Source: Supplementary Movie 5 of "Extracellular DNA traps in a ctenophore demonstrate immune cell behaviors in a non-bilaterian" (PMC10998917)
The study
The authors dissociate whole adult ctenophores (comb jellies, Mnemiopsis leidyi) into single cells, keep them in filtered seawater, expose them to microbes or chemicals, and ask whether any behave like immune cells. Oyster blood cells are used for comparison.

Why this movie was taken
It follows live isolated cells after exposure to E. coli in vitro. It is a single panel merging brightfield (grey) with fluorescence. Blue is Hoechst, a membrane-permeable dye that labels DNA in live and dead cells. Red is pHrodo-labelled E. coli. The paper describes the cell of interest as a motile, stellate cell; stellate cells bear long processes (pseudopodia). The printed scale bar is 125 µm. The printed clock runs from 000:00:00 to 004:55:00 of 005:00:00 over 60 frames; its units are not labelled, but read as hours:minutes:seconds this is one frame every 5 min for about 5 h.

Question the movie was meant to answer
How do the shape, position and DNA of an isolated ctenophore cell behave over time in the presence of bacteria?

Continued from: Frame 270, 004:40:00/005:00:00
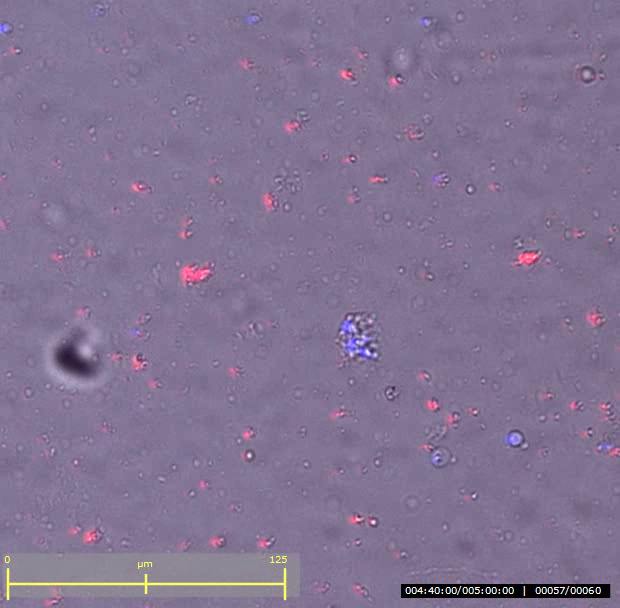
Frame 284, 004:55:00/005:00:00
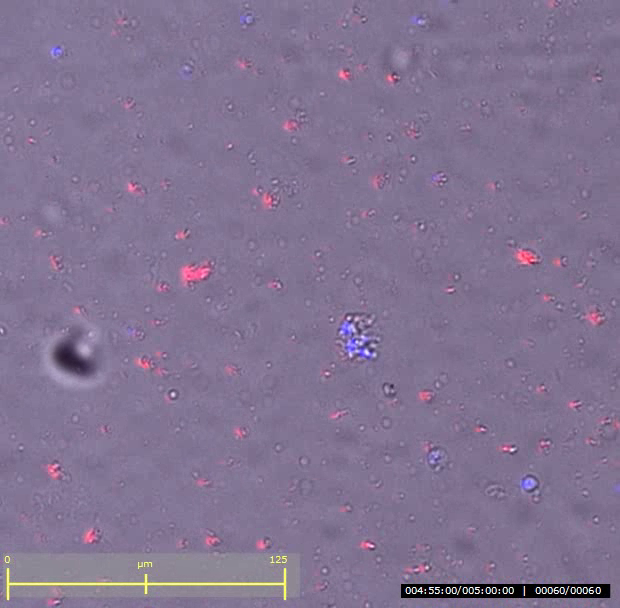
The ruptured cell shows almost no further change in the last 15 minutes. Its granules and Hoechst-positive clumps keep their place and arrangement, still about 20 by 24 µm, while a small Hoechst-positive cell drifts about 21 µm nearby. At least 95 minutes after rupture, the exposed DNA is probably still condensed or bound to debris stuck to the substrate. A faint pHrodo signal along one margin becomes slightly stronger from 4:45, but it stays much weaker than a free bacterial particle, so it is at most slight accumulation.

Over the whole movie, the cell retracted its processes, rounded up, stayed in place for about 90 minutes, then drifted and spun, was held again while still turning, and burst within 5 minutes, without visible uptake. Rounding to a circle followed by rupture fits the order seen in human neutrophil trap release (PMC6138659), so a compact trap remains possible. The chromatin swelling that drives rupture there was not visible. Lytic death from isolation, dye or illumination fits as well. One cell without a bacteria-free control cannot separate these; a membrane-impermeant DNA dye and chromatin or granule markers would help.

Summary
A single ctenophore cell, kept with *E. coli*, went from a stretched, two-process shape to a burst remnant. It held a span of roughly 130-135 µm until 0:20, then slackened its processes and folded them together. Between 0:25 and 0:45 its body travelled nearly 60 µm, trailing a process, probably through contraction with some crawling, though flow may have helped. It settled by 0:55, turned slowly in place while its last process shrank, lost that process by 1:35, and stayed as a rounded body about 21-22 µm wide. After 2:25 it drifted, probably passively, and spun clockwise at 20-25° per 5 minutes. From 2:50 it stayed in one place, still turning, and became almost perfectly circular. Its surface broke open between 3:15 and 3:20, leaving granules and Hoechst-positive clumps that settled by 3:25-3:30 and barely changed through 4:55.

Contraction and adhesion probably governed its shape, and membrane failure ended its life. A phagocyte would engulf and acidify bacteria, while a trap-forming cell would release chromatin. Here pHrodo-positive bacteria touched the cell without visible uptake, and its DNA was exposed without obvious spreading.

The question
The movie answers partly. Shape and position are clear: the cell is extended at 0:00, teardrop-shaped and displaced at 0:40, rounded by 1:45, still intact but displaced and rotating at 2:45, intact at 3:15 and ruptured at 3:20. Its early movement was not clearly directed crawling, although it outran nearby particles; its later movement was probably drift. The spin is well supported, its cause is not.

The DNA stays inside the outline while that remains sharp, as patches that turn with the cell and cover a steady area, and lies exposed but clumped from 3:20 to 4:55. Its Hoechst signal drops by about a fifth around rupture, so a little may have escaped. Exposure after rupture is well supported. Regulated trap release is not, because no chromatin swelling, strands, spreading cloud or clear bacterial capture appears. With one cell and no bacteria-free control, the movie cannot show that bacteria caused any of this.

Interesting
The cell's Hoechst signal is patchy from 0:00, long before rupture, and clumps persist to 4:55. A lobed nucleus, ingested DNA or dye held in granules could explain this. The pattern is clear, its cause unknown. Confocal imaging with histone, nuclear-envelope and lysosome markers would separate these.

The cell waits about 100 minutes between losing its last process and bursting, without progressive swelling, and spins through the last 50 minutes. In another movie from the same study, a stellate cell with no bacteria in view absorbs two processes and grows new ones within minutes, so retraction alone need not mean death. The delay could reflect a regulated programme or slow death; the spin could be flow twisting a loosely held cell or torque made by the cell. Many cells, with and without bacteria, in still fluid and at reduced illumination, should be followed with a membrane-impermeant DNA dye and an osmotic control.

Bacteria form larger pHrodo-positive clumps outside cells, one beside this cell by 0:50 and another landing far from it by 2:45, both then stuck to the substrate. Secreted or leaked material could agglutinate them, but simple settling and stickiness seem equally likely. Comparing clumping in plain seawater, cell-conditioned seawater and DNase-treated conditioned seawater would test this.

